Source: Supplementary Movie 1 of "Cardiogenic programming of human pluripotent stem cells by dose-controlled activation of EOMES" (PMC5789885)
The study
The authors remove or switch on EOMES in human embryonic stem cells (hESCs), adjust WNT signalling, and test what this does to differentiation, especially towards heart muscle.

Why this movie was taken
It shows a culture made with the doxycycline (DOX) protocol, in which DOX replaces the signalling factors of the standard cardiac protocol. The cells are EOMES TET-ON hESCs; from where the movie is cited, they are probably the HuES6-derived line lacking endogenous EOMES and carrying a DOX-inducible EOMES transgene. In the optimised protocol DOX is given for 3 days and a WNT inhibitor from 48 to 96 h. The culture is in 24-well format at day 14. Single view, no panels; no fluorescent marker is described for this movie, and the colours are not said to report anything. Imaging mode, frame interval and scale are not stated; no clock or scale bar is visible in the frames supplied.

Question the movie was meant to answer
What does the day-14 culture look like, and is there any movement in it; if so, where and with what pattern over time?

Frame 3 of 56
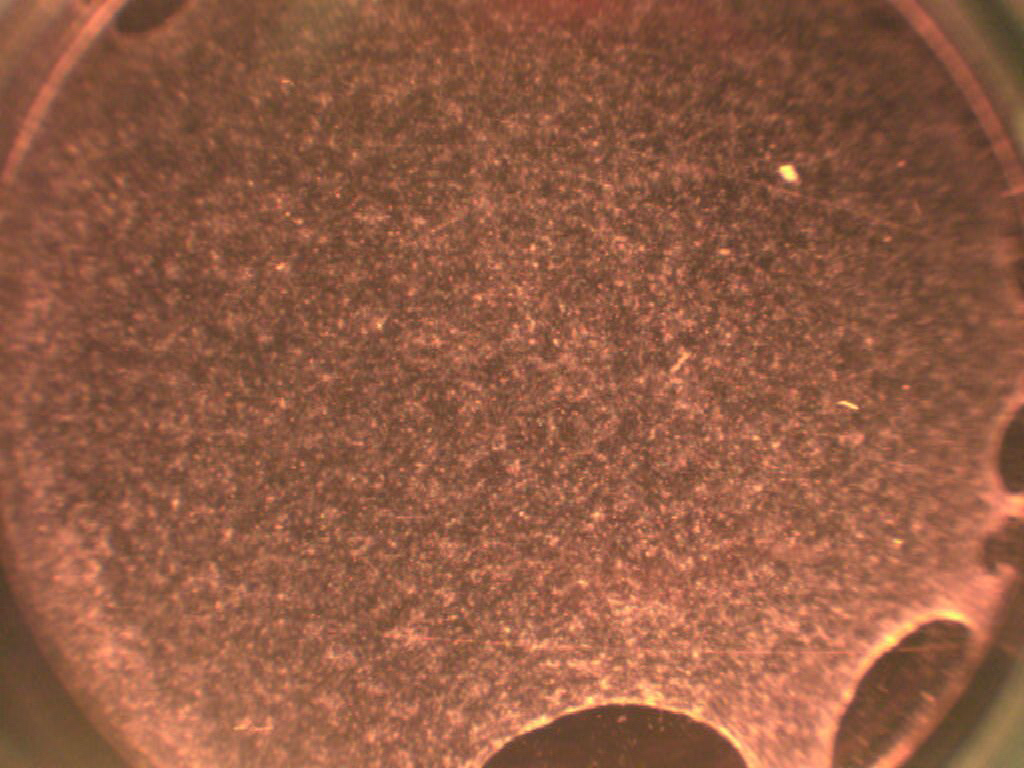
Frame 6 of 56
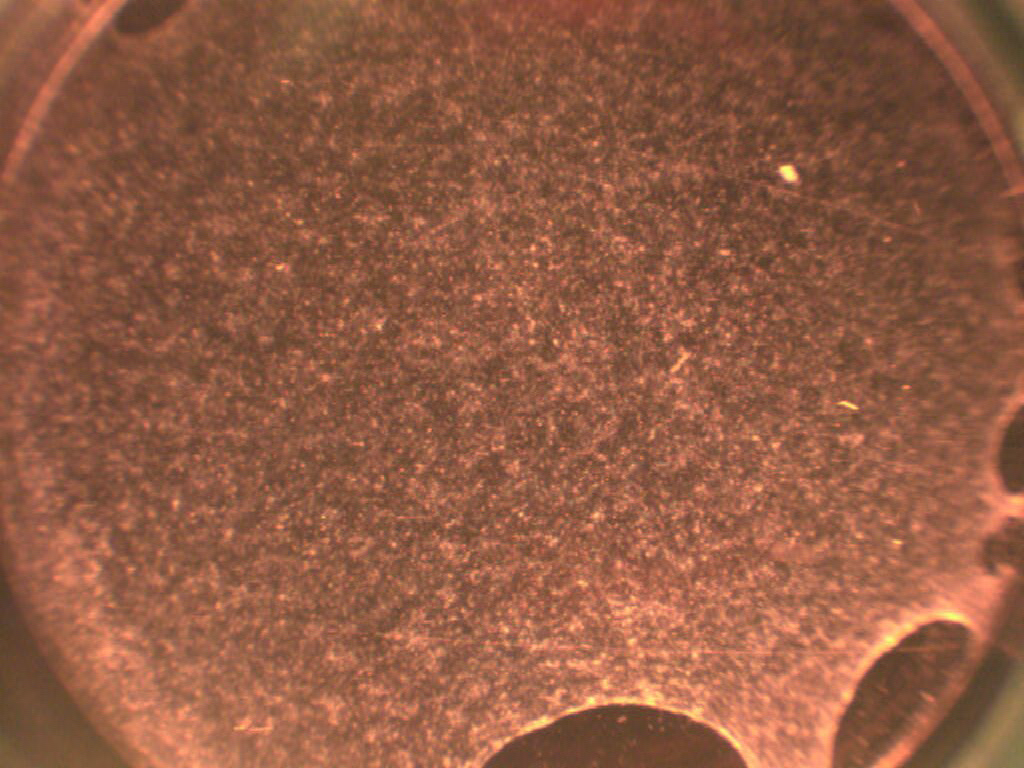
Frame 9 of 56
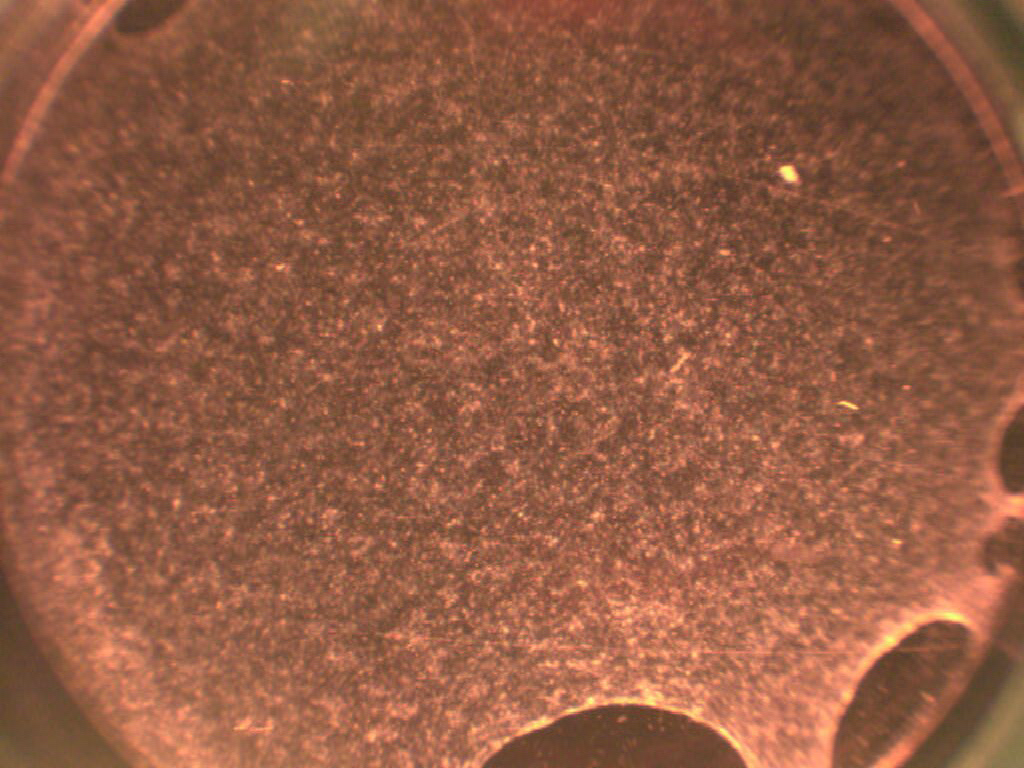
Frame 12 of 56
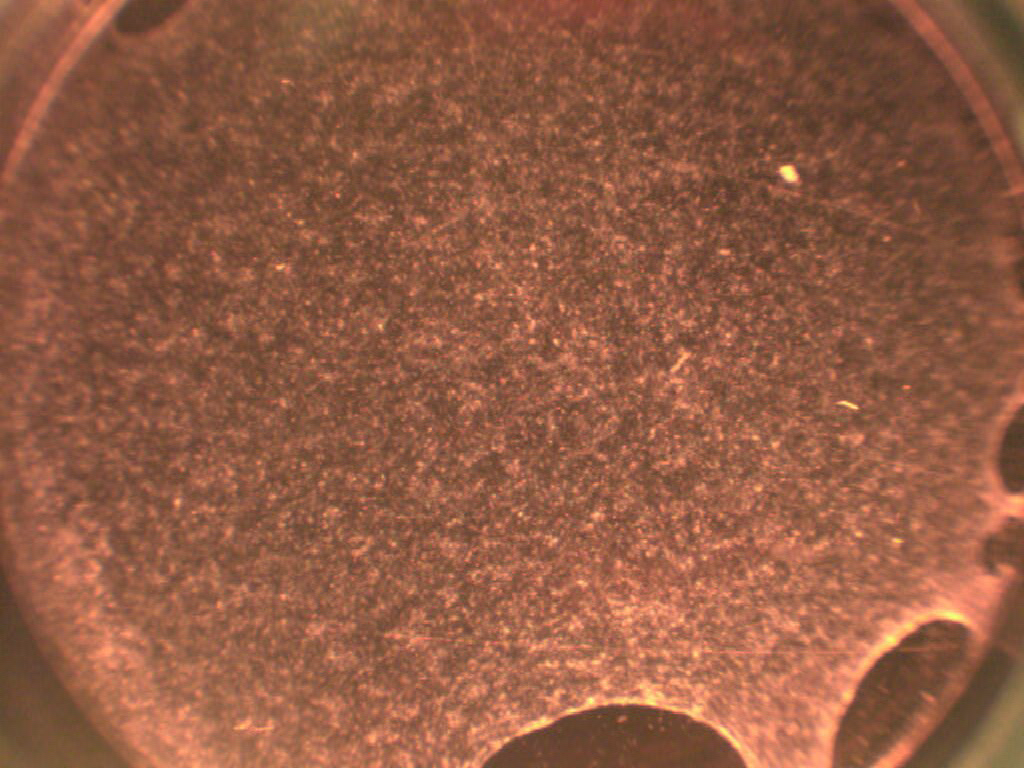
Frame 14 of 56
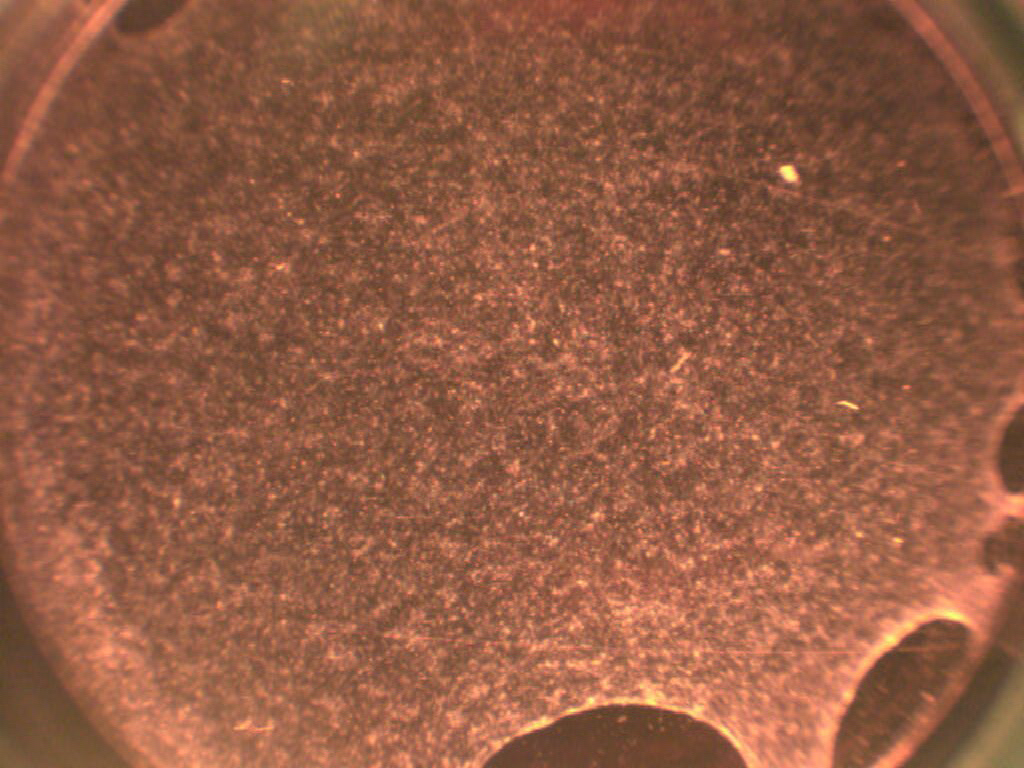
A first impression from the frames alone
The contraction wavelength is only about a fifth to a seventh of the well, so several waves fit in the sheet at once. Two values in the notes combine without the frame interval. Fronts move roughly a hundredth of the well's width per frame, and cycles last about 18 frames in most of the sheet and 13 to 14 at the late hooked centre. The product is a wavelength of about 0.13 to 0.18 of the well's width, or roughly 2 to 3 mm if the well is a standard 24-well size. Established knowledge: re-entry needs a path at least as long as the wavelength, so a short wavelength lets rotors and several fronts coexist. Inference: slow conduction through immature or sparse gap junctions, or non-muscle cells between the cardiomyocytes, makes this culture prone to re-entry. It would also explain why the sheet never rests as a whole.

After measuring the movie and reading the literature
Closely spaced contraction waves around a rotating spiral
In one dish of human stem-cell-derived heart muscle, a rotating spiral and neighbouring waves of contraction cross the sheet together, only about one seventh to one fifth of the well apart (roughly 2-3.3 mm if the well is standard size).

What cannot be tested comes first: the movie has no clock, no voltage signal, no connexin or troponin stain and no standard-protocol partner, so the reader's cause for the short spacing stays open. It is one well and about three beats.

The observation itself holds. Strain maps of this steady view show a one-armed spiral of contraction at lower left, the same with three analysis windows. Along lines leaving the core, the beat phase spans more than a full cycle in 43-48 of 48 usable frames, against 11-16 for matched noise. Plane-wave fits give 157-229 px, or 0.145-0.21 of the well; directly visible pairs of fronts are 144-160 px apart. Several waves therefore share the sheet, and 18-25% of it is converging in every frame by a relative threshold.

Several measurements go against a tidy version. Two sharp fronts on at least half of the rays appear in only 10-13 of 56 frames. Noise passed through the code gives front spacings of 88-176 px, so front spacing alone proves little. The phase-gradient route fails its noise test. The rotor area does not simply speed up: one long interval of about 19-23 frames travels outward between shorter ones, and I have dropped my earlier claim that spacing follows the cycle.

Spacing is speed times cycle. It bounds the refractory wavelength of re-entry theory from above but does not equal it. If the well is 15.6 mm wide, spacing is 2.1-3.3 mm, well below about 9 mm for induced rotors in hESC atrial sheets. The paper's own electrode recordings give a QT-like interval of about 370 ms in related cells; if that applies here, speed is below roughly 6-9 mm/s, against 35 mm/s reported at day 18 elsewhere. Slow conduction is likely. Weak excitability or a cool stage explain it as well as sparse gap junctions or the roughly 15% cTnT-negative cells of Fig. 2b.

The paper calls the culture near-homogeneous and beating. Figs 1-4 and Supplementary Fig. 2 show no propagation, and keyword searches of text, supplement and review file found no waves. Movie 2 has travelling fronts but too small a field.

Spontaneous rotors in hiPSC sheets are already published, as are motion-mapped spirals. What remains new is an unreported example in a primary EOMES-programmed well. The original frame interval and voltage mapping of several such wells beside standard-protocol wells would decide the cause.

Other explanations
1. Filter artefact (0.03). For: noise spacing is of similar size at the 14-px window (120 px), and local phase-gradient wavelength cannot separate data from noise (noise 242 px). Against: spiral seen with all windows, direction coherence, more than one temporal cycle on lines from the core in 43-48 of 48 frames against 11-16 in noise.
2. Short recovery time rather than slow conduction (0.2 as main reason). Spacing cannot separate them without a clock. Against: QT-like interval about 370 ms in related pCMs, not measured here.
3. Slow conduction from low excitability or a cool stage with normal coupling (0.45, at least as likely as the reader's account). Warm medium gave about twofold higher speed in PMC9830584. SCN5A and other ion-channel transcripts were grouped as similar to the standard protocol, which says nothing about channel function.
4. Passive mechanical tugging instead of conduction (0.05). Fronts keep a steady speed and turn around a tip; tugging may still blur strain near holes and edges.
5. Separate pacemakers without re-entry: unlikely at lower left because of the spiral tip (0.05); open for the right half.

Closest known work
Nearest: PMC10949974 (opened): hiPSC cardiac sheets plated at lower density spontaneously form single or multiple rotors. Same: spontaneous rotors. Differs: replated sheets, optical mapping. 
PMC5715012 (opened): motion vectors show anchored and meandering spirals in hiPSC tissue sheets after an IKr blocker, favoured by mixed non-muscle cells; baseline 43 mm/s. Same: contraction-based spiral. Differs: drug-induced, 3D.
PMC5509676 (opened): pacing-induced rotors in hESC atrial sheets, about 9 mm by speed x cycle.
PMC9830584 (opened): spirals at 'very small spatial scale' in a TSA-treated 96-well; dye-free mechanical waves.
PMC5339708 (opened): hESC-CM speed 35 mm/s at day 18.
PMC10850789 (opened): spontaneous travelling waves in closed-loop hiPSC tissue around a pillar; PMC7031392 (opened): circulating waves in hiPSC rings. PMC10487143 (opened): review, slow conduction facilitates re-entry.
Left as new: an unreported rotor in one primary, unreplated EOMES-programmed well, with a 2-3 mm spacing.

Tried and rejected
Withdrawn: the claim that spacing follows the rotor's cycle. Spacing was 148, 144, 200, 144 px in four quarters and does not track the intervals cleanly; the cycle change is one long interval travelling outward. Spacing from local phase gradient set aside (noise 242 px). Phase-singularity counting too noisy, 18-38 per frame, so no rotor count or precise tip path. Whole-clip analysis of Movies 2 and 3 failed because of stage moves. Absolute speed not measurable.

